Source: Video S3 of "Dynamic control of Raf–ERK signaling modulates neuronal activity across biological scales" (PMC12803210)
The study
The authors build opto-miniRaf, a blue-light-controlled activator of ERK signalling delivered by AAV, and test in cultured neurons, brain slices and mice whether ERK signalling affects neuronal activity.

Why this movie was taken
It belongs to a before/after pair testing the MEK inhibitor PD098059 (2 µM), which blocks ERK activation. S3 is before the drug; S4 is after 5 min in it. Primary rat cortical neurons carry opto-miniRaf and the calcium sensor jRCaMP1a (red, brighter when calcium rises), and were imaged at day 13 in culture. Single panel, widefield epifluorescence, 10× objective. The methods give 4 frames per second; the printed clock runs from 00:00 to 12:27, units not stated and, read as min:s, not obviously matching that rate. Scale bar 100 µm.

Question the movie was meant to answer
What spontaneous calcium activity do these neurons show, how is it distributed across cells and time, and does it differ with and without the MEK inhibitor?

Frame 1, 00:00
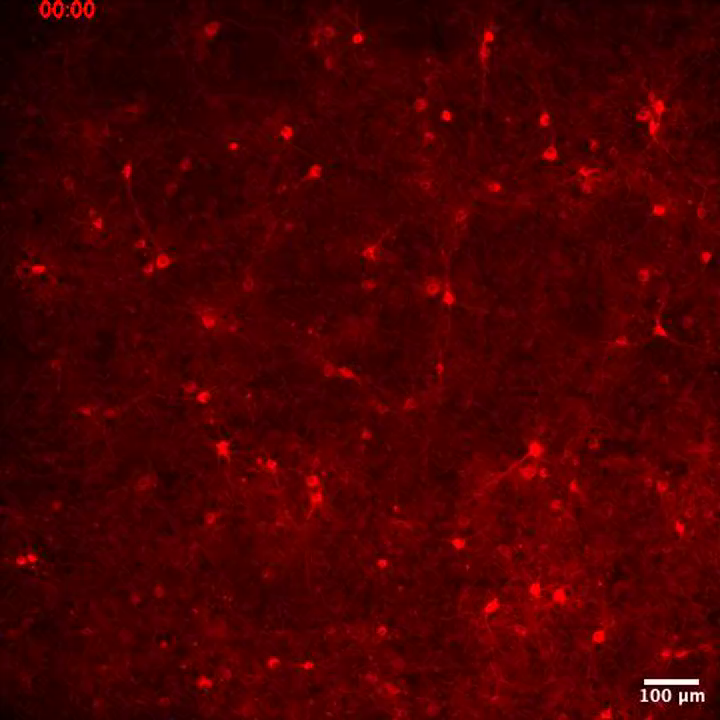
Cortical neurons at day 13 in culture have formed a recurrent network, with scattered cell bodies set in a dense mesh of axons and dendrites. In cultures of this age, excitatory synapses typically let firing spread from cell to cell, often as network-wide bursts driven by AMPA and NMDA receptors, while GABA-A receptors restrain it (PMC6742722). Each spike opens voltage-gated calcium channels, and strong synaptic drive adds entry through NMDA receptors. jRCaMP1a binds that calcium and brightens, then fades over roughly seconds as pumps and exchangers clear it, so it reports bouts of firing better than single spikes. The experiment asks whether this activity depends on Raf–MEK–ERK signalling, which the neurons can drive through opto-miniRaf and which PD098059 blocks at MEK. From its place in the file order, this is more probably the recording made after about 5 min in PD098059 than the one before.

Dozens of somata stand out at very different intensities, a few with a thick proximal dendrite, and several are ring-like, as expected for a sensor kept out of the nucleus by an export signal (PMC4846379). The diffuse signal between them probably comes from fine neurites plus out-of-focus light. A single frame cannot separate high calcium from high sensor expression, so the brightest neurons, such as the one extending a long dendrite in the close-up, may be firing or simply well transduced. The network appears intact, but its activity can only be judged from changes over time.

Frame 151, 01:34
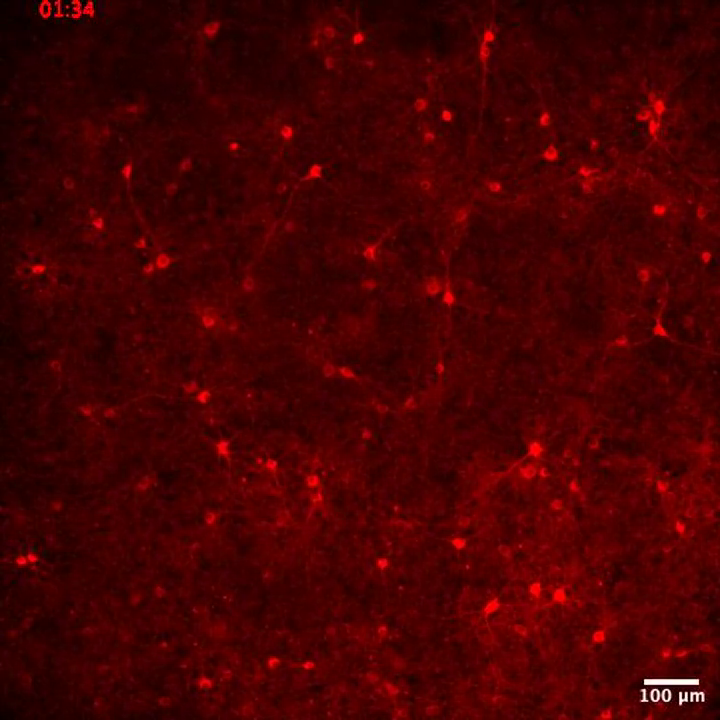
The network is quiet as a whole, but several neurons fire on their own, each at its own time. The small soma below the bright pair in the upper centre brightens and fades about five times. The small soma just above the upper-left bright pair rises by about half near 00:45 and again near 01:25. The lower cell of the pair at the upper edge lights strongly near 00:51 and stays up for about ten clock units, which suggests a longer spike train. The lower cell of the stacked pair below the centre flickers almost continuously. No other cells rise together with any of these, so intrinsic firing or private synaptic input is likelier than a network burst.

The brightest somata, including the lower-right cell with the long dendrite, hold nearly the same signal. That makes high jRCaMP1a expression the likelier reason for their brightness, although a steadily raised calcium level is not excluded.

The mesh between cells dims slowly and smoothly, as bleaching would do. Cells can therefore spike here without igniting their neighbours, so recurrent excitation is either weak or held in check. Nothing yet says whether ERK matters.

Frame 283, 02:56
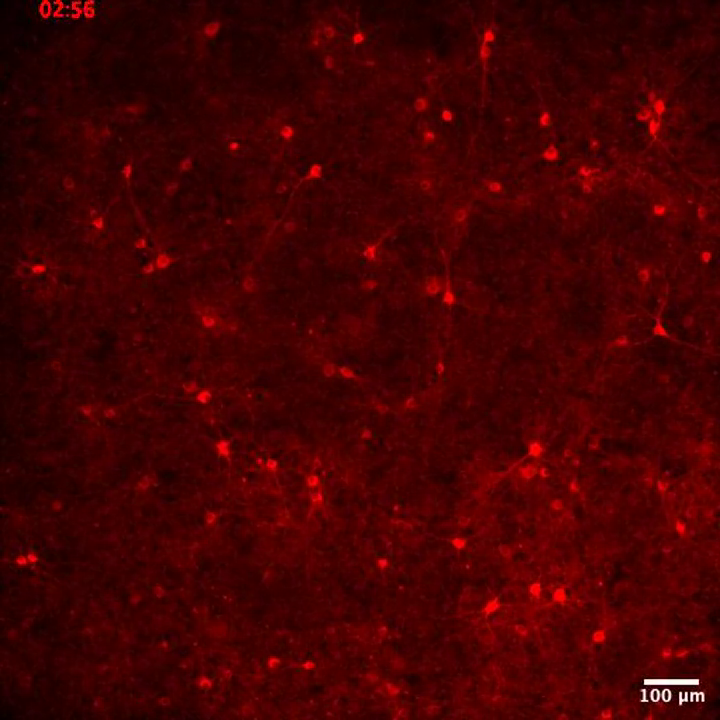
A small group of distant neurons fires together once, briefly, near 02:25, the first hint of shared activity. Calcium rises within one sampling step in the ring-like soma left of the stacked pair, which lies below the star-shaped neuron, in two upper-left neurons and in a soma to the lower right of the stacked pair. About ten sites take part, spread over roughly a millimetre, and most fade within about five clock units. Long recurrent axons could recruit them together, but so few cells may also have coincided by chance.

Otherwise firing stays private. The small soma above the upper-left bright pair fires near 01:49, the lower cell of the upper-edge pair gives another long rise from about 02:29, and the small upper-centre soma fires repeatedly. Near 02:42 the long dendrite of the bright lower-right neuron brightens, with a small rise in its soma. That neuron is therefore active as well as rich in sensor.

The mesh keeps dimming slowly, as bleaching would do. The rarity of shared firing does not by itself show ERK block, since untreated cultures also pause between bursts.

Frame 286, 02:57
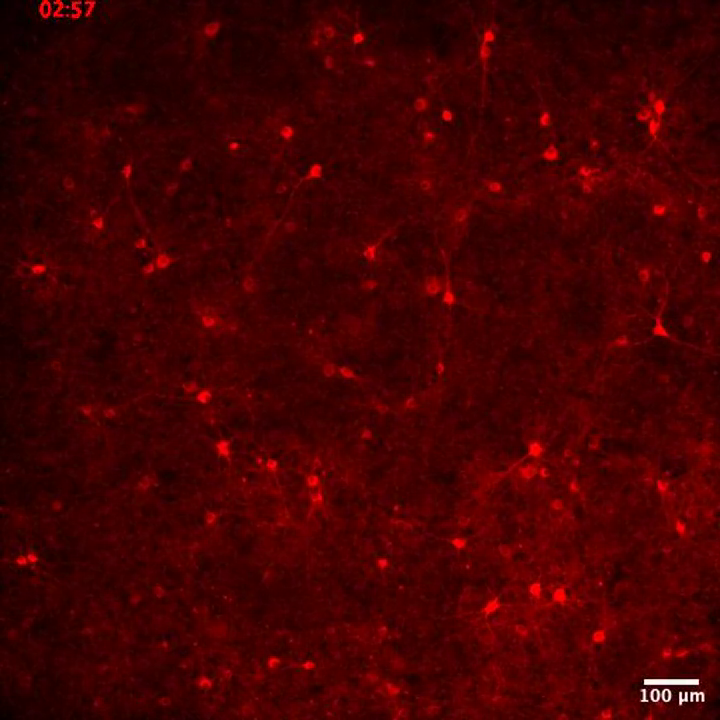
One small soma beside the bright cell near the upper edge fires within this single clock step, its jRCaMP1a signal rising by about a third. A short run of spikes opening its voltage-gated calcium channels would do this. The same cell has flickered on its own before, so it probably has its own drive or is unusually excitable.

The rest of the network stays near rest across the step, with no shared rise yet. The soma below the star-shaped neuron, the upper-left neurons and the small soma above the upper-left pair are unchanged. The strongly labelled somata, including the pyramidal-shaped neuron with several dendrites and the lower-right cell with the long dendrite, keep nearly the same signal.

Whether this cell leads its neighbours or fires alone cannot be told from one step, and nothing here bears on ERK.

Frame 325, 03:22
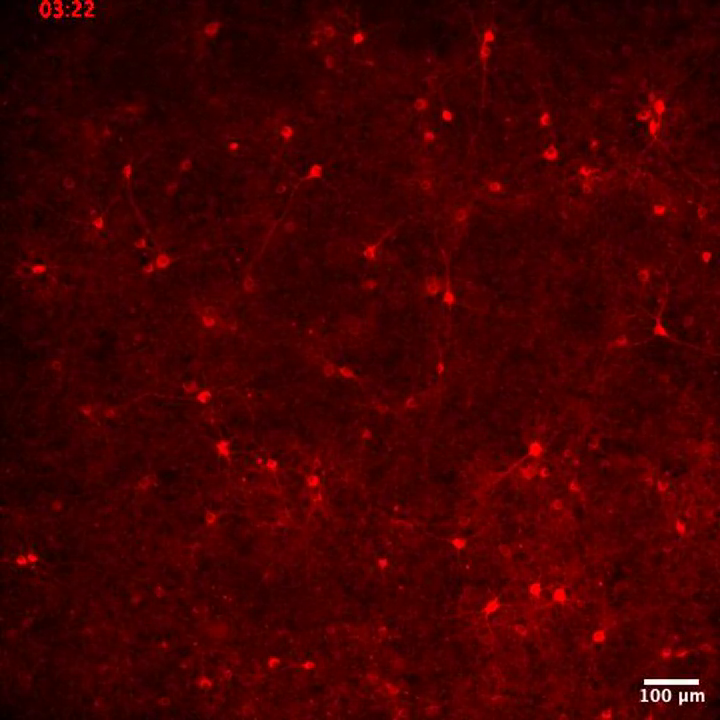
The network fires its first clear shared bout near 02:59, one sampling step after the small upper-edge soma rose, and spends the rest of the interval clearing calcium. jRCaMP1a rises together in the soma below the star-shaped neuron and its process, the lower stacked cell, the upper-left neurons and their dendrites, the small soma above the upper-left pair, a soma midway down the centre and cells near the bottom and right edges. About 40 sites join, spread over more than a millimetre, with no spreading front resolved. Recurrent excitation through long axons probably recruits them. The upper-edge soma fired first, but it also fires alone, so it need not be the trigger.

Dendrites return to baseline within a few clock units. Somata take longer: the soma below the star-shaped neuron needs roughly ten, as pumps and exchangers clear calcium and the sensor releases it.

The lower stacked cell ends dimmer than before the bout, while its partner holds steady. Its earlier near-continuous firing has probably paused, perhaps through potassium currents or inhibition. Most bright somata barely change, so the bout involves only part of the culture. How ERK bears on this remains untested.

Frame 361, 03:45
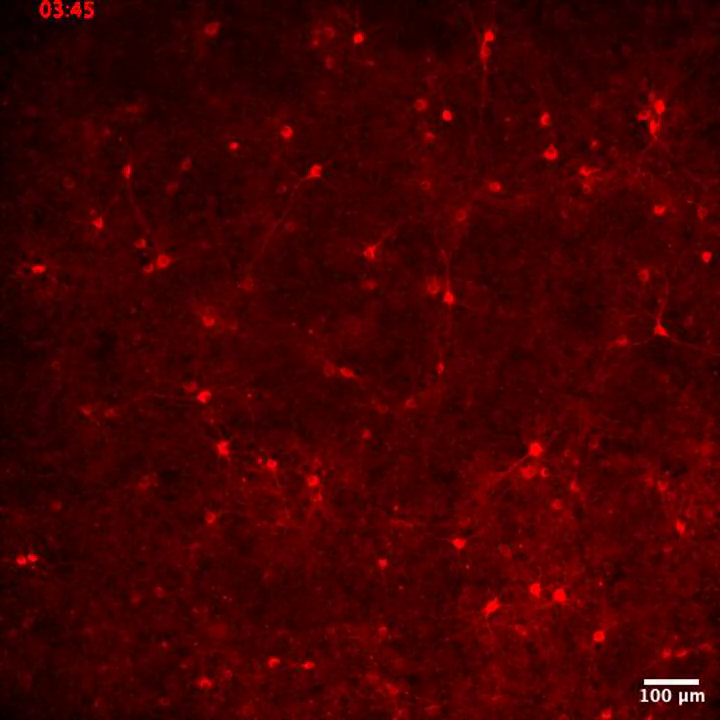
Firing is again mostly private, with a weak partial bout near 03:32. The upper-left neuron with the long dendrite climbs over several clock units and then peaks with small rises in the soma below the star-shaped neuron and in cells near the bottom edge. Most members of the earlier bout do not respond, so excitation probably fell short of igniting the group.

A far-left soma fires strongly on its own near 03:30 and takes several clock units to fade. The small soma below the bright pair in the upper centre fires near 03:35 and again near 03:42, fading in between while its neighbours hold. Its dimming is therefore calcium clearance after brief firing rather than a loss of focus.

The lower-right bright somata keep a nearly constant signal. The culture thus holds cells that spike alone and a larger set that spikes together only at times. Its dependence on ERK remains untested.

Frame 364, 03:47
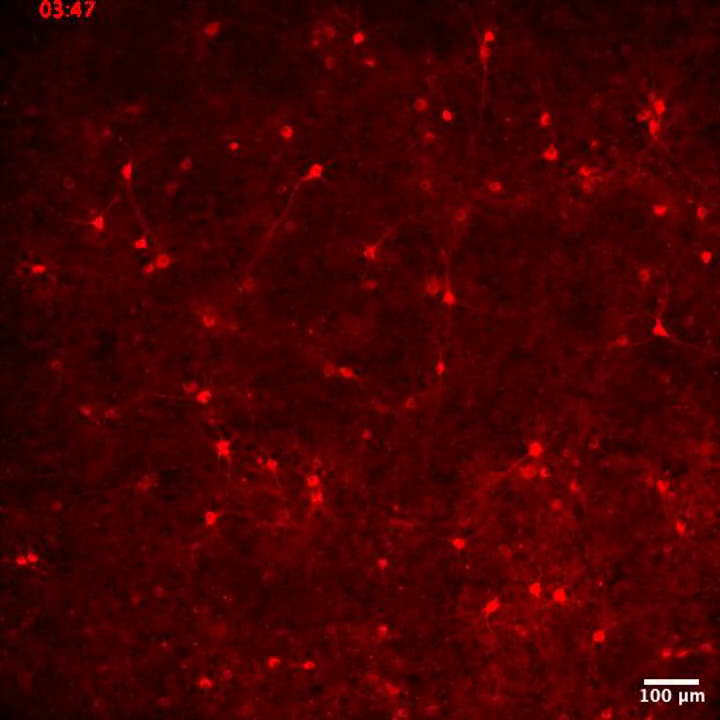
A subset of neurons fires together again, the second clear shared bout and the largest so far, with about 50 sites joining. Within one clock step, jRCaMP1a brightens in well-separated cells: the star-shaped neuron left of centre, the soma below it, the lower cell of the stacked pair, the upper-left neuron with the long dendrite, and several cells along the left and right sides. The mesh between cells also rises by a few per cent in every region, as calcium in fine neurites would do, though scattered light from bright cells adds to it. Bright neighbours barely change, so focus or illumination cannot explain the large selective rises. Recurrent excitatory synapses probably recruited these cells, with spikes opening voltage-gated calcium channels; no spreading front is resolved.

The soma below the star-shaped cell lights together with its process, which has faded by the end while the soma stays bright. Thin neurites typically clear calcium faster, having more membrane per volume.

Most of the cells that fired at 02:59 fire again, about 47 clock units later, so this is a recurring ensemble. The lower-right bright group seems not to join, although near-saturated display could hide small rises.

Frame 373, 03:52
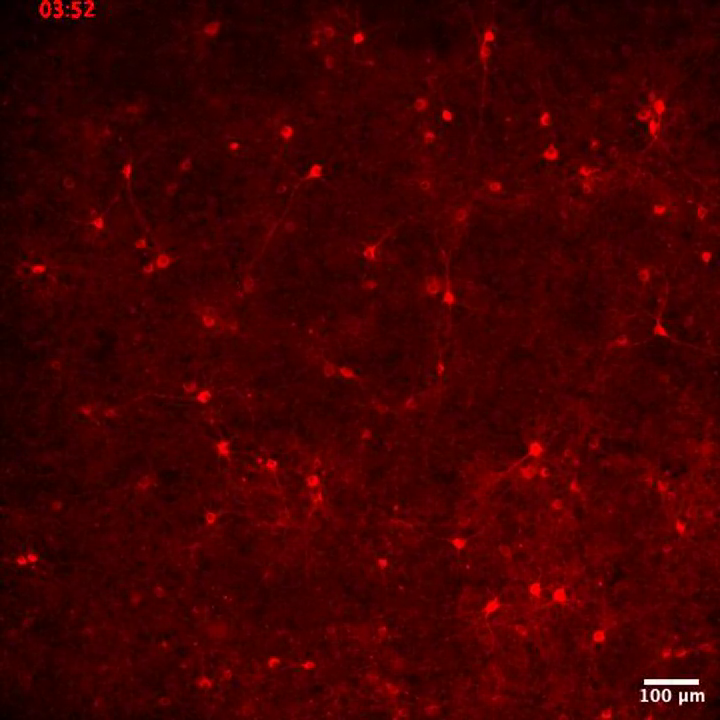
The neurons that fired together are now clearing calcium, and no second bout re-excites them as a group. The soma below the star-shaped cell, the lower cell of the stacked pair and the star-shaped neuron all dim progressively. So do the upper-left neurons, the small upper-edge soma and a cell at the far right. With spiking probably stopped, voltage-gated channels close while pumps and exchangers remove calcium, and jRCaMP1a's own slow unbinding stretches the decline.

The upper stacked partner and the bright soma above the star-shaped cell hold nearly steady, so bleaching or defocus cannot explain this selective fall. A shared rise followed by a shared decay supports a brief, synchronous event in part of the network. Synaptic inhibition, potassium currents or depleted transmitter could have ended it; calcium alone cannot say which.

The soma below the star-shaped cell is still slightly visible above its surroundings, but that may be its baseline. ERK's role remains untested.

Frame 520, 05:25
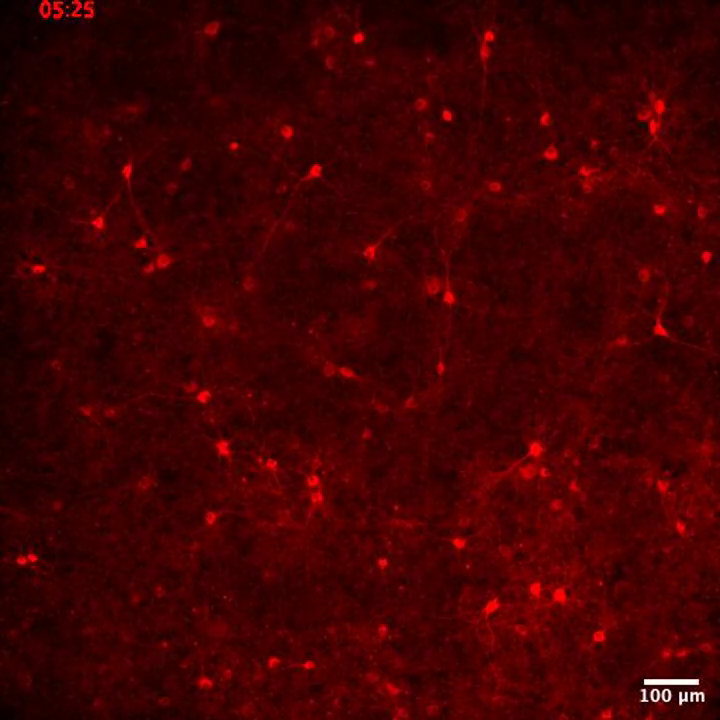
The same scattered ensemble fires twice more in this interval, near 03:59 and near 05:24. The first bout comes only about 13 clock units after 03:46 and recruits fewer than half as many sites. The upper-left long-dendrite neuron and the lower stacked cell rise almost fully, the soma below the star-shaped cell only partly, and the small soma above the upper-left pair not at all. Members with depleted transmitter or lingering potassium currents probably could not respond so soon.

A long stretch without a full bout follows, but single cells stay active. The lower stacked cell, the upper-left neuron and the small soma above the pair rise together near 04:39, and a few other cells near 04:47, too few to call a bout. The lower-right neuron's long dendrite brightens near 04:19 and 05:16 while the ensemble is quiet.

Near 05:24 about 35 sites fire together, and the soma below the star-shaped cell again shows a lit process, so this bout is caught early. Gaps of about 13 and 85 clock units rule out a steady rhythm; variable drive and recovery probably set when the group ignites. This does not test ERK dependence.

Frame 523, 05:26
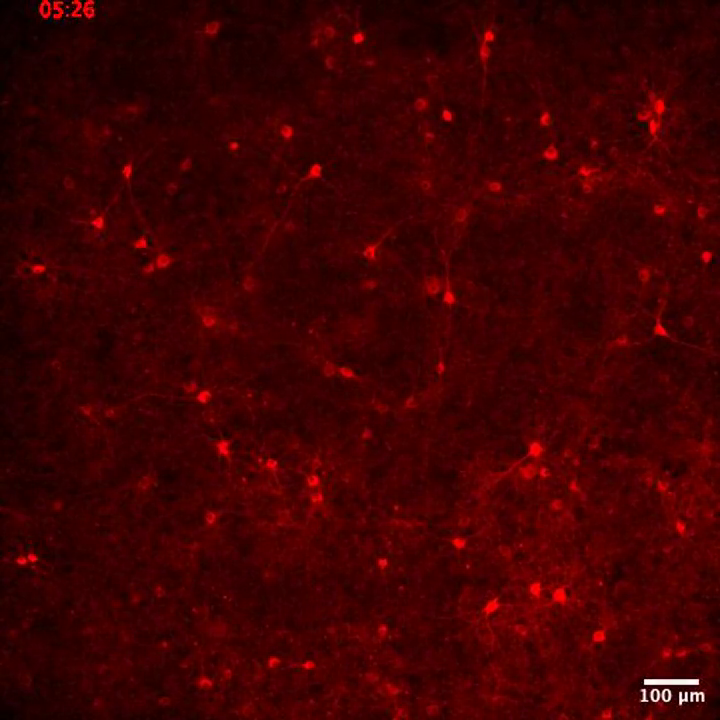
The participating neurons are already clearing calcium one clock step after their shared rise, so spiking in this event has probably largely stopped. The soma below the star-shaped cell dims to a ring and its lit process almost disappears. The lower stacked cell, a faint far-left soma and a cell at the far right also fade. Steady neighbours, such as the bright soma above the star-shaped cell and the upper stacked partner, make focus or bleaching an unlikely cause.

Dendrites lead the fall again: the upper-left neuron's long dendrite fades more than its soma, and the upward dendrite of the pyramidal-shaped neuron at the right also weakens. This supports faster clearance in thin processes, where pumps and exchangers serve less volume, though an earlier end to synaptic calcium entry could contribute.

The 05:25 frame was therefore near the peak, and the bout was brief. What ended it, and whether ERK matters, remains unresolved.

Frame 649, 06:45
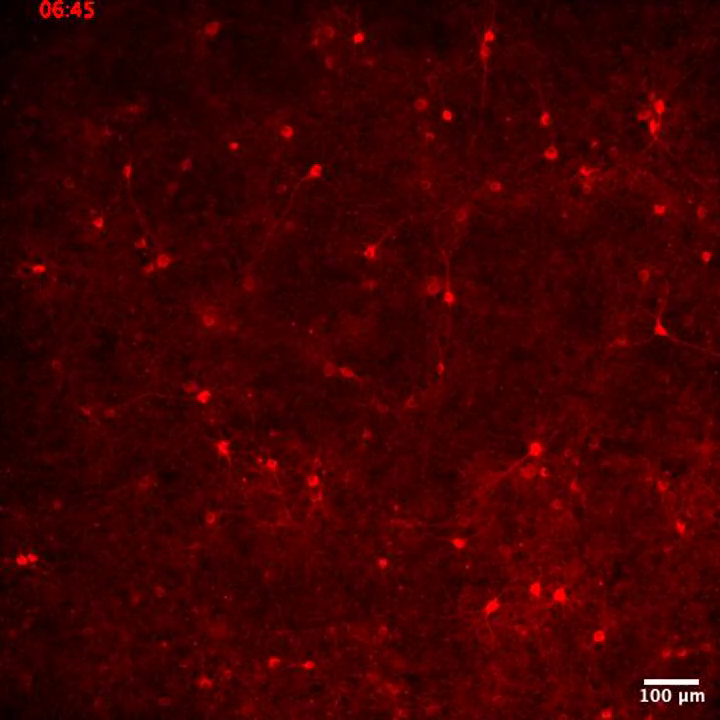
The participating neurons return to resting calcium, and several cells then fire on their own without igniting the ensemble. The lower stacked cell has lost most of its signal by 05:40, while its partner stays steadier, which again points to calcium clearance after the shared bout.

At 05:50–05:52 the lower-right neuron brightens strongly along its long dendrite and slightly in its soma, then falls back by 06:05. A bout of spikes, perhaps with dendritic synaptic calcium entry, would do this. The lower stacked cell stays dim then, so this is not a shared event.

Near 05:57 one of the upper-left neurons, the small soma above the bright pair and a far-left soma rise within a clock step or two. Near 06:24 the lower stacked cell and that small soma rise again. Each time only a handful of sites take part, no more than chance overlap among busy cells could give. The ensemble thus stays below ignition for some 80 clock units although several members fire, so firing by a few members is not enough to start a bout.

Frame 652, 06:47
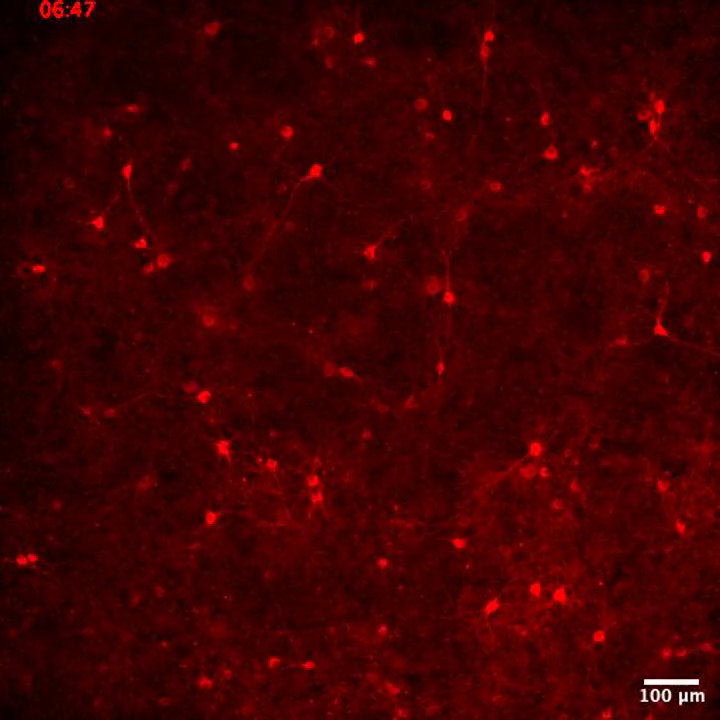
The same scattered subset of neurons fires together for a fifth clear time, confirming a recurring ensemble rather than a chance coincidence. Within one clock step, jRCaMP1a brightens in the soma below the star-shaped cell and its process, the lower stacked cell, the star-shaped neuron, several upper-left neurons and a small soma near the top edge. A cell at the far right also rises, so the nearly 50 participating sites span roughly a millimetre. Recurrent excitation along long axons probably recruits them faster than this sampling resolves, as no front is seen.

By 06:47 the lit process is already fading while its soma stays bright, repeating the neurite-first clearance of the earlier events. The upper stacked partner and lower-right group barely change, so participation remains selective, though near-saturated cells could hide small rises.

This event comes about 82 clock units after the last, with no full bout between, and is again large. Earlier gaps ran from 13 to 85 units, and the shortest was followed by a small bout. Fuller recovery of transmitter or excitability after a long pause could explain the difference.

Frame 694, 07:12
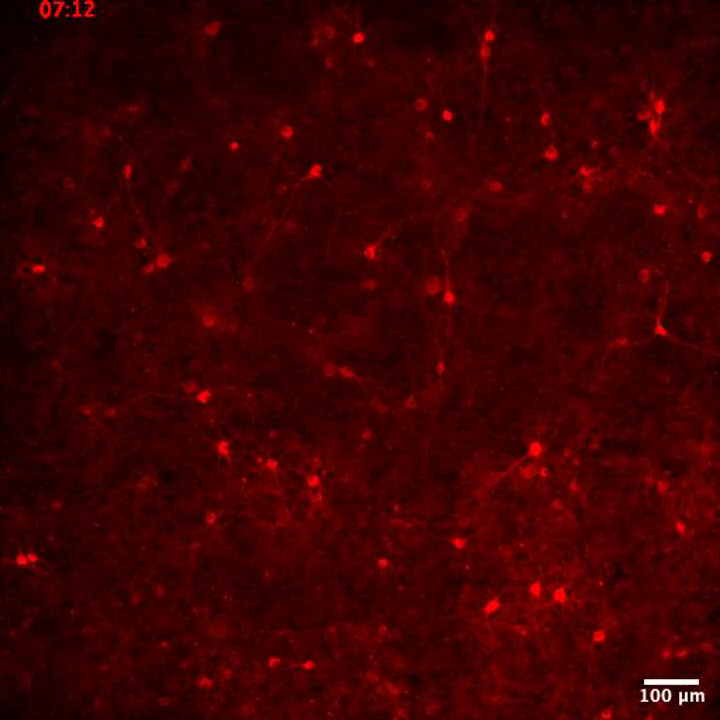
The ensemble returns to rest and stays there, so the fifth bout was again brief and nothing re-ignites it by 07:12. The soma below the star-shaped cell and the lower stacked cell lose much of their signal by about 06:55, then settle more slowly to dim rings. This suggests that spiking has stopped and that pumps, exchangers and slow calcium release from jRCaMP1a set the decline. Two small upper-left somata and one near the top edge sink almost into the mesh, so much of their visibility at 06:47 came from calcium. The upper stacked partner holds steady, which again argues against bleaching.

From about 07:02 the lower-right neuron's long dendrite and soma brighten together while the ensemble is quiet, then fade over several clock units. The lower cell of the upper-edge pair also fires alone near 07:05. The lower-right neuron has now fired this way near 02:42, 04:19, 05:16 and 05:50 as well, each time outside a shared bout. That suggests separate drive, although bouts fill so little of the recording that five misses could be chance.

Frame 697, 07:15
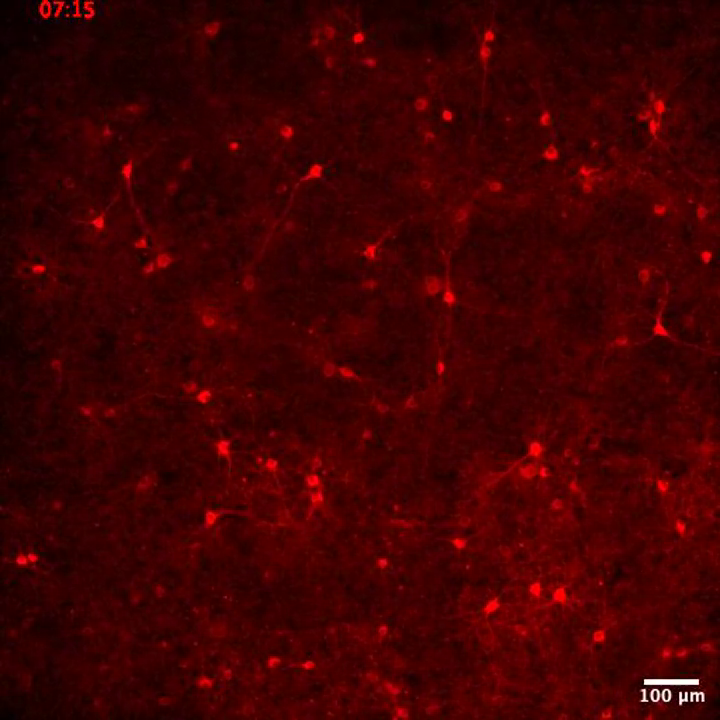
The same scattered ensemble fires a sixth clear time, and this frame catches it near onset. The neurons are still at rest at 07:14. One clock step later jRCaMP1a rises together at about 50 sites, in the star-shaped neuron, the soma below it, the lower stacked cell, several upper-left neurons and small cells near the top and bottom edges. No spreading front is resolved, so recurrent synapses probably recruit them within one step.

Neurites are fully lit here: the process of the soma below the star-shaped cell stands out for over 100 µm, and the upper-left long dendrites brighten along their length. Back-propagating spikes and synaptic input probably open calcium channels along them before fast clearance dims them, as in earlier events.

The lower-right group again barely changes, so participation remains selective. This bout follows the last by only about 28 clock units yet is just as large, whereas the repeat after about 13 units at 03:59 was small. The ensemble therefore probably recovers most of its readiness somewhere between those two times.

